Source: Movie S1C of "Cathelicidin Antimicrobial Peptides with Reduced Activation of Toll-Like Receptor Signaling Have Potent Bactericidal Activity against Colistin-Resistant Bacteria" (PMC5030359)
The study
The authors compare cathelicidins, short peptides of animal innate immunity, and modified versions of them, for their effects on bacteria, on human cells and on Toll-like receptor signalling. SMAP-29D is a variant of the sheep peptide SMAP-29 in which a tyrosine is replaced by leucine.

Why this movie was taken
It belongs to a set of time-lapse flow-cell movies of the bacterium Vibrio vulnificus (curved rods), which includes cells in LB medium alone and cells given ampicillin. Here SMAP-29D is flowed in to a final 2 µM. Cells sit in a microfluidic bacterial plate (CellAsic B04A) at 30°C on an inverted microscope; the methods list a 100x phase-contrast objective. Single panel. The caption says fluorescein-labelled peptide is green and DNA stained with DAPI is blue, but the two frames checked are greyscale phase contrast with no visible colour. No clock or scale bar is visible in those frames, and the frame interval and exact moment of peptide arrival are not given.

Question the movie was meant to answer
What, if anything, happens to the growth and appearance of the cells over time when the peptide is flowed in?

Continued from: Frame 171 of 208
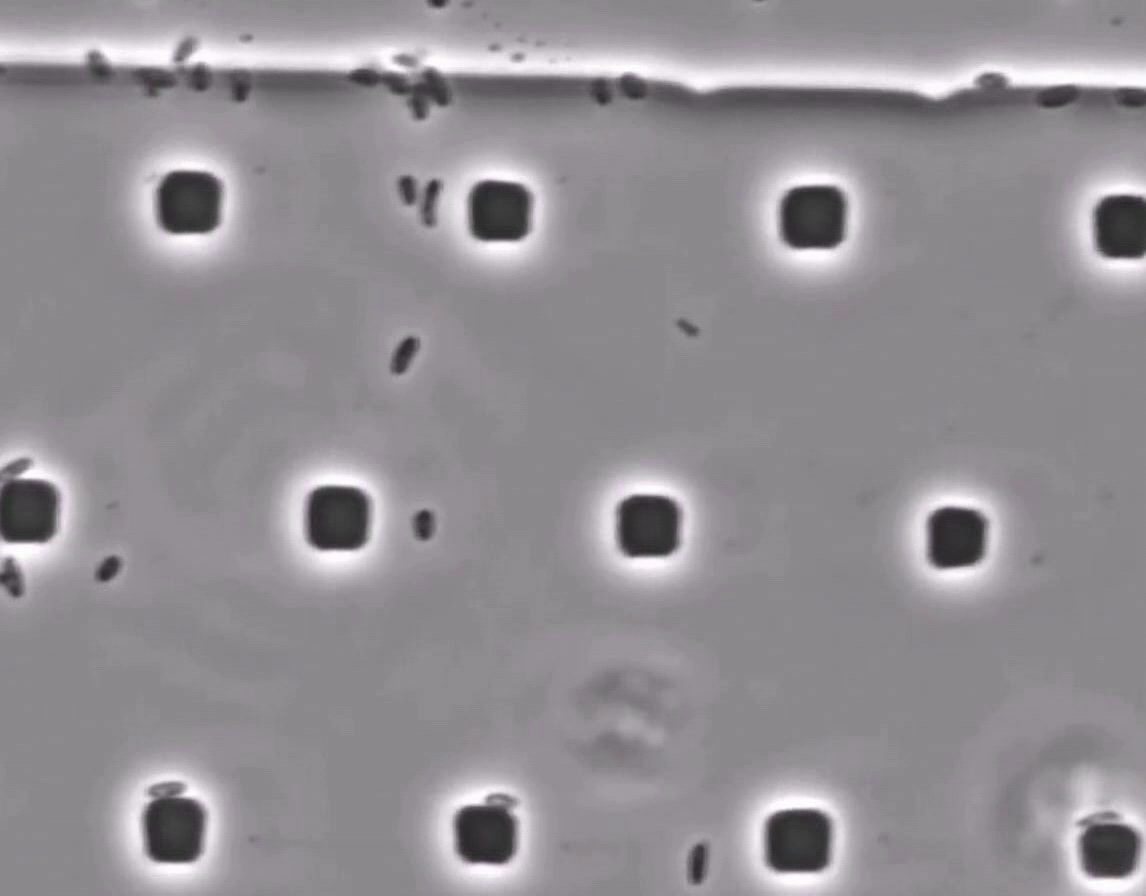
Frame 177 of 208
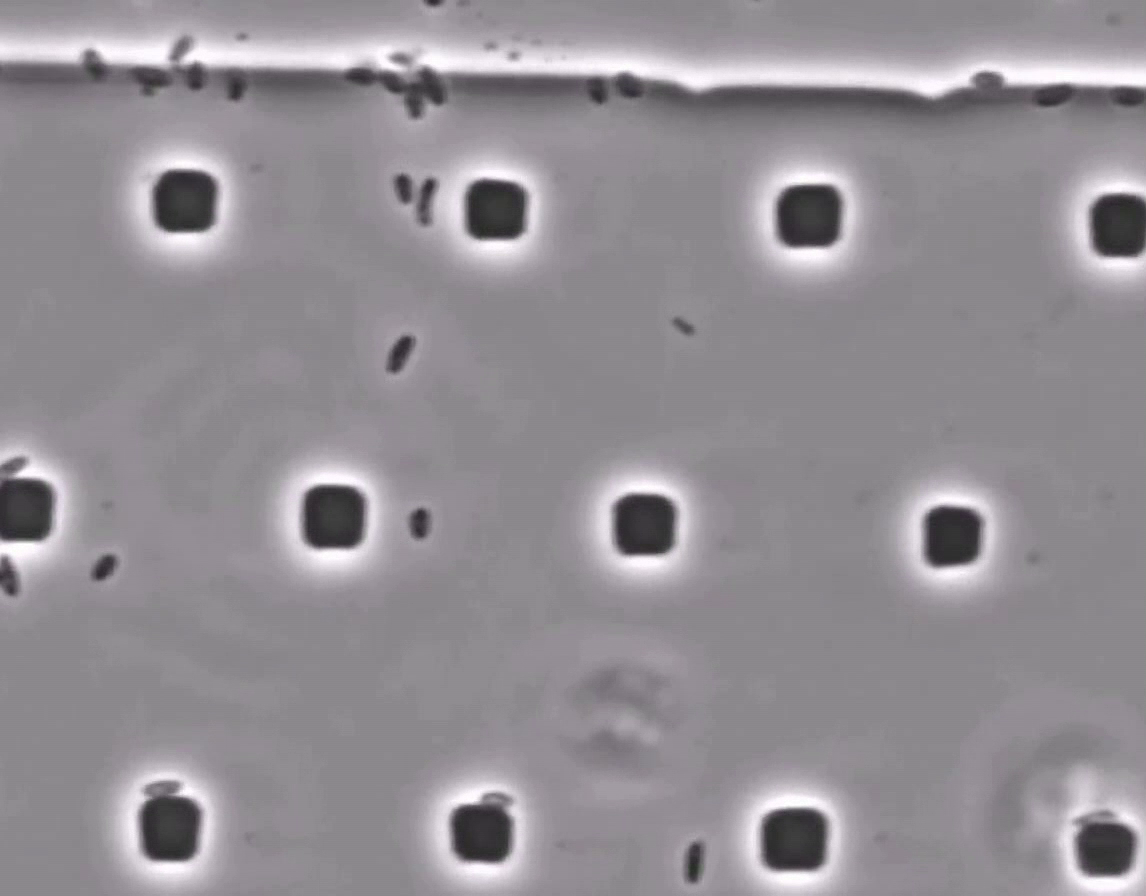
The bacteria did not visibly change over this interval. The pair beside the upper post, the isolated rod below them and the short middle-row cell keep their phase-dark contents and their slightly reduced size, and none constricts or bursts. The small pale body in the open is also unchanged, and every rod shifts together with the posts, so only the stage has moved. Most of the lobe below the left-hand post has left the field.

With about 85% of the movie gone, no cell has shown delayed lysis or regrowth. If SMAP-29D is responsible, it has probably disabled energy supply or synthesis while leaving most of the wall strong enough to hold the macromolecules. The comparison with cells in LB alone supports inhibition: in that movie a few rods fill the whole field within 60 frames. It would be decisive only if both movies were taken at known, similar intervals, and these cells were not seen growing beforehand.

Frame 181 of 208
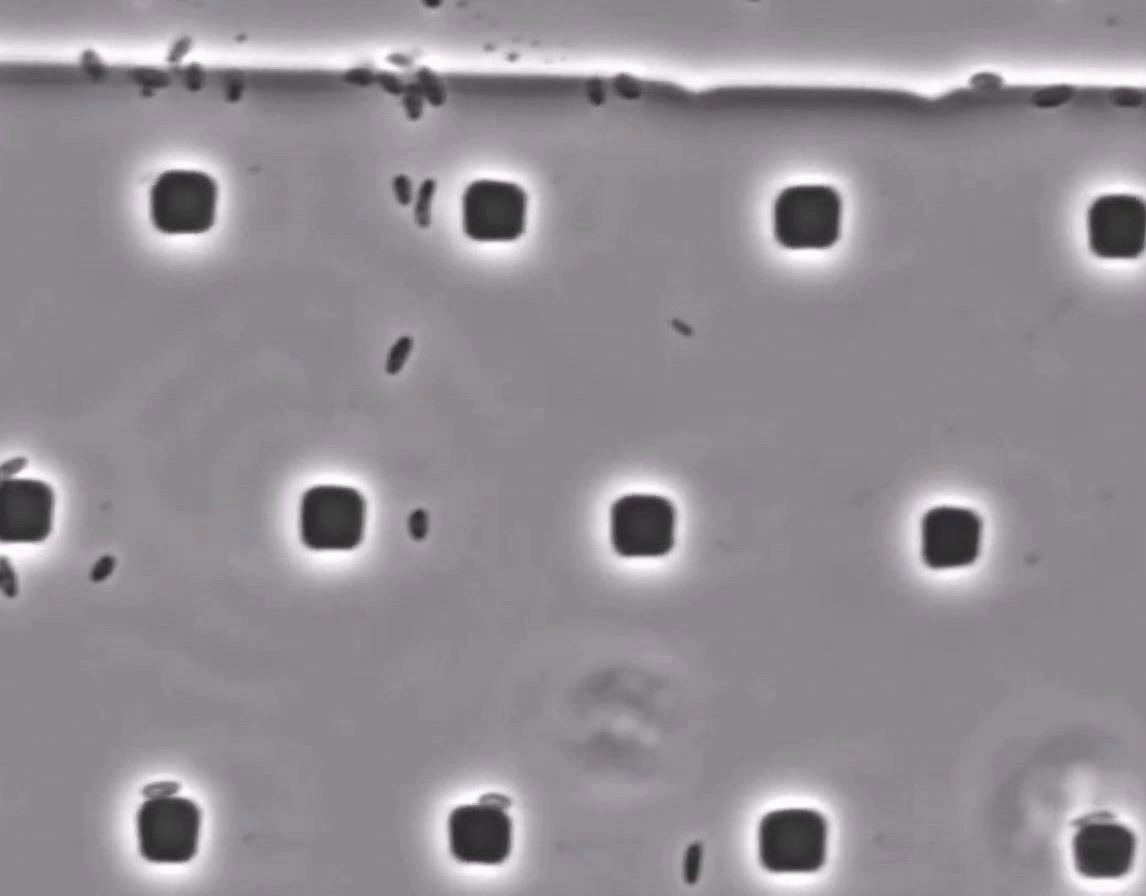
The bacteria did not visibly change over these four frame steps. The pair beside the upper post, the isolated rod below them and the short middle-row cell keep their phase-dark contents, none constricts or bursts, and the small pale body in the open is no paler. Internal mottling varies only within flicker, and the rods move with the posts.

These cells were never seen growing in this movie, so it shows sustained absence of growth, not the moment of arrest. The two early side lobes and the slow shortening since then suggest that the envelope was attacked during the recording, probably soon before frame 11. Inactivity before that time would not by itself explain new lobes. The retained dense cytoplasm still argues against gross lysis.

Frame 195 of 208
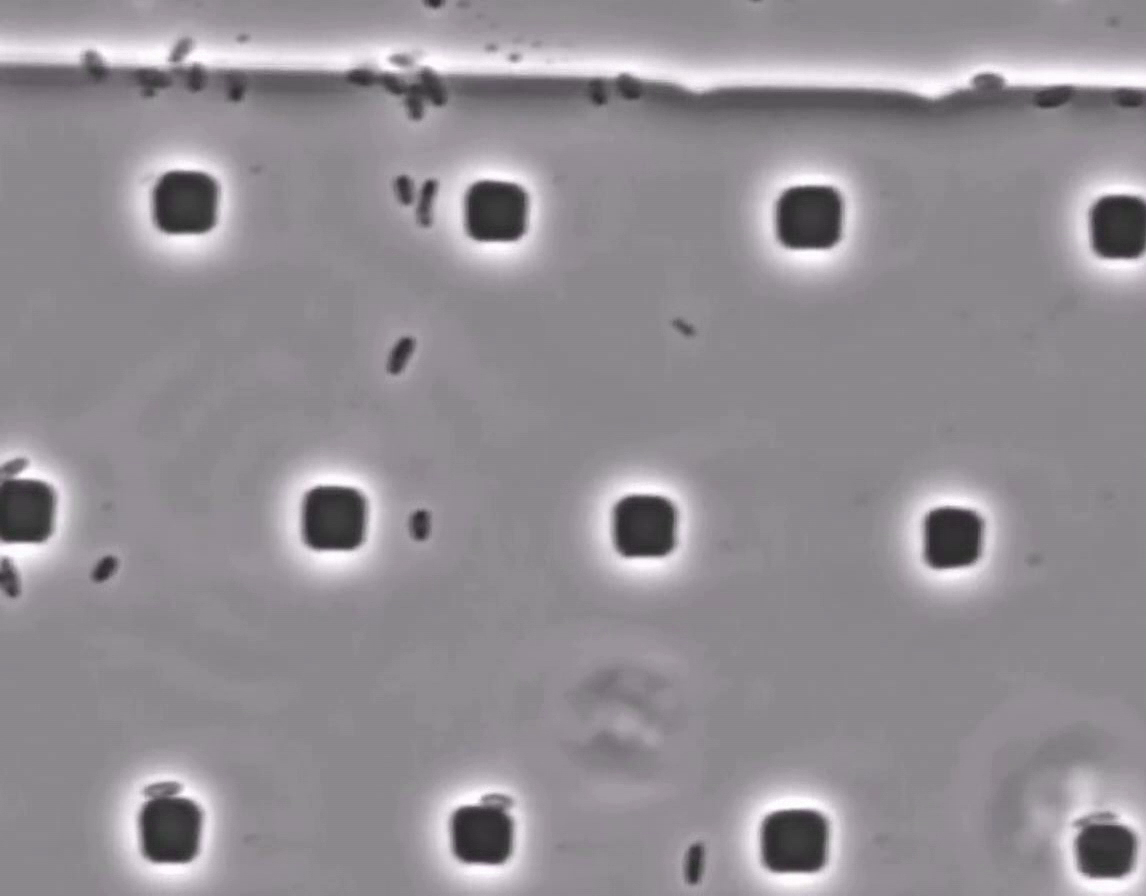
The bacteria did not visibly change over this interval. The pair beside the upper post, the isolated rod below them and the short middle-row cell keep their phase-dark contents, none constricts or bursts, and the small pale body holds its shape. The isolated rods stay short, and the slight change in the pair's mottling is within flicker. Only part of the cell below the left-hand post is still in the field.

With about 94% of the movie gone, there is still no sign of an escaping subpopulation. In E. coli at sublethal doses of LL-37, the first cells killed soak up peptide and spare the rest, which then regrow; higher doses overwhelm this (PMC12467774). Here the cells are sparse and peptide is supplied by flow, so such protection is less likely. Whether 2 µM is lethal to V. vulnificus is not shown by this movie, but SMAP-29D slowed growth of the related V. cholerae at only 30 nM (PMC6737244). That would make uniform stillness unsurprising, with prior inactivity of some cells still possible.

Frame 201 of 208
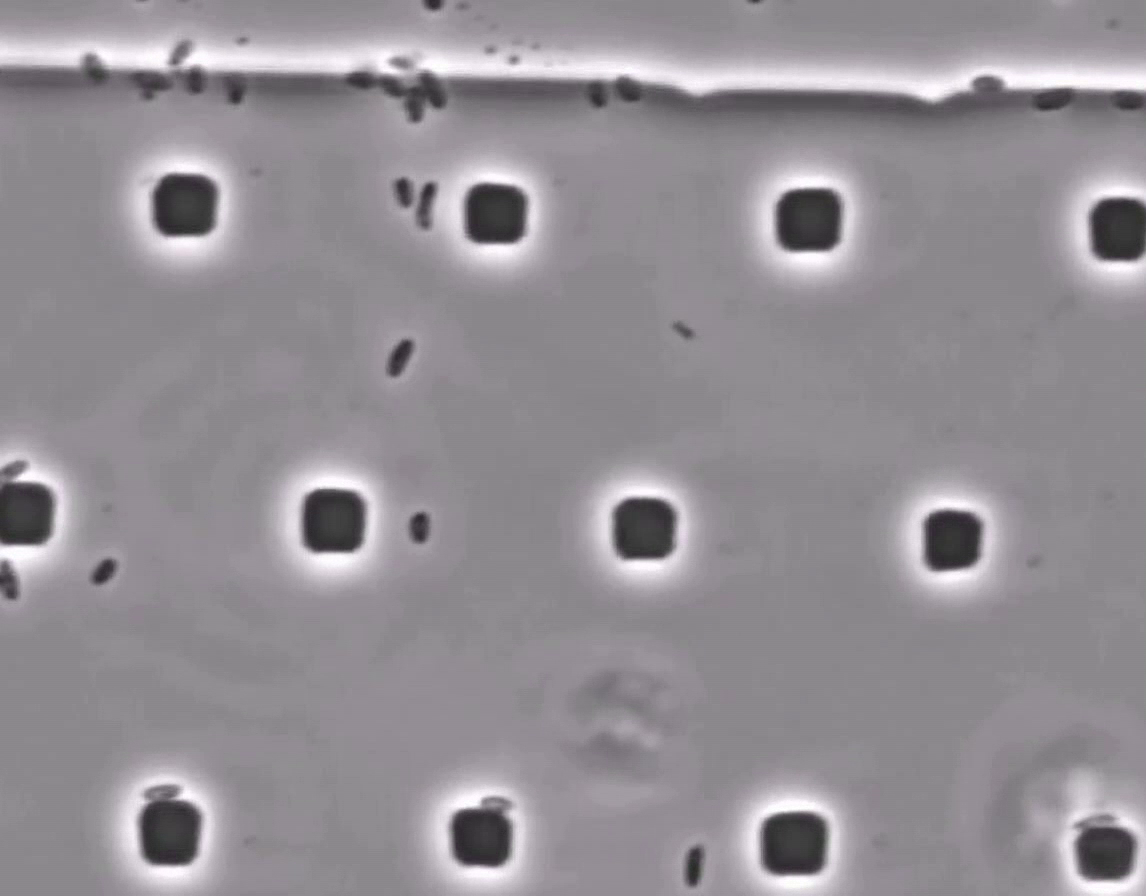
The bacteria did not visibly change over these six frame steps. The pair beside the upper post, the isolated rod below them and the short middle-row cell keep their phase-dark contents. None constricts or bursts, and all of them shift slightly together with the posts.

Holding a rod shape takes no continuing metabolism: peptidoglycan is a covalently linked mesh, so a dead or de-energized rod can keep its outline until enzymes cut the wall. It can also relax to a slightly smaller size when turgor is lost, as these rods have done since the start. The steady outlines therefore show that most of the wall has not been broken down, not that the cells are alive.

Sustained absence of growth with slight shrinkage and without gross lysis remains the finding. SMAP-29D acting on the membrane, and through it on energy and synthesis, is the probable cause, but nothing in this movie reports the peptide.

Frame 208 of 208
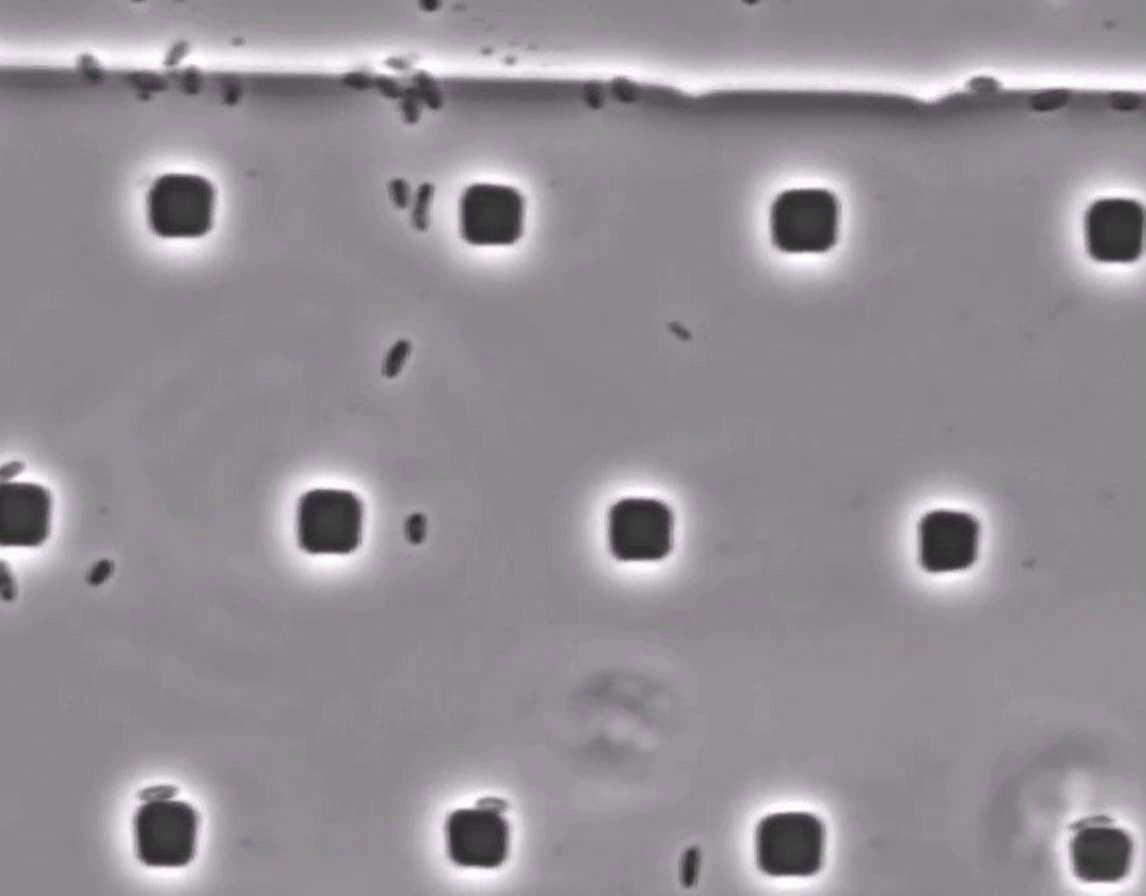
The bacteria did not visibly change before the movie ended. The pair beside the upper post, the isolated rod below them and the short middle-row cell keep their phase-dark contents, and none divides or bursts. Slight mottling in the pair and the short cell stays within earlier flicker. The field edge now hides the side lobe on the cell below the left-hand post.

Over the whole recording, the free rods added no envelope; they ended about 7 to 11% shorter and lost about a tenth of their summed darkness, a small loss compared with lysis. Two cells put out side lobes together near frame 11. Small shrinkage, lobes and patchy interiors fit a peptide that made the inner membrane leaky and weakened the wall in places, so that cytoplasm was partly pushed into blebs. Cells in LB alone, in a companion movie, grow until they fill the field, which strengthens the case for inhibition. A membrane dye in this field would be needed to show the lesions, and regrowth after washout or a viability stain to separate killing from stasis.

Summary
Vibrio vulnificus rods grow by inserting wall and membrane along their length, then dividing at mid-cell. SMAP-29-type peptides are cationic helices that, in other work, disrupt membranes (PMC9871035). Here the envelope stopped short of both growth and gross lysis, but it did change. At frame 11 two separated cells, the rod below the left-hand post and a rod on the chamber edge, each began to put out a side lobe; both lobes grew until about frame 17 to 22 and then held. They are probably membrane blebs filled with cytoplasm.

Between about frames 20 and 50 the short middle-row cell and the rod against the lower left post became uneven inside and mostly stayed so. The four free rods in the open shortened slowly, mainly after frame 30, ending about 7 to 11% shorter. The posts and a small pale body did not shrink, so this is unlikely to be focus. None divided or burst, and most stayed phase-dark. The lobe below the left-hand post reaches the field edge by frame 139 and is hidden by frame 208.

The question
The movie answers much of it. With SMAP-29D supplied, the visible cells did not grow: the free rods added no length and none divided. Their appearance changed in three modest ways: two side lobes, patchier interiors in some cells, and slight shrinkage. They did not filament, balloon or lyse.

The companion movies sharpen this. In LB alone, rods elongate at once and fill the field within 60 frames. With ampicillin, they bulge and then balloon. A movie of labelled SMAP-29D shows DNA gathering into a round lobe on the side of a rod, like the lobes here. Together these favour peptide-made envelope lesions with growth inhibition. Limits remain: the cells were never seen growing beforehand, the peptide's arrival and the frame interval are unknown, and killing cannot be told from reversible inhibition. If the frames are close together, too little time may have passed for growth to show, though the lobes and the shrinkage would still need a cause.

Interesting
1. Two distant cells began to bulge in the same frame, 11. This could mark the peptide's arrival. In Vibrio cholerae, a related cathelicidin makes stable blebs where the wall is being remodelled, and cytoplasm and DNA move into them (PMC6737244). I am confident that the lobes appeared and grew; that they are blebs is probable. Labelled peptide, DNA stain and a membrane dye in this field would test it.

2. The free rods shrank by 7 to 11%, gradually. Lost turgor through a leaky inner membrane is the likely cause, as proposed for V. cholerae, which shortens by 10 to 20% (PMC6737244). The shortening is clear but the cause is inferred; propidium iodide or a membrane-potential dye would test it.

3. Only two of the visible cells blebbed, although all the free rods followed shortened. Perhaps blebs need an actively remodelled stretch of wall, or many are too small or face out of the focal plane. This is a guess; labelling new wall before adding peptide would test it.

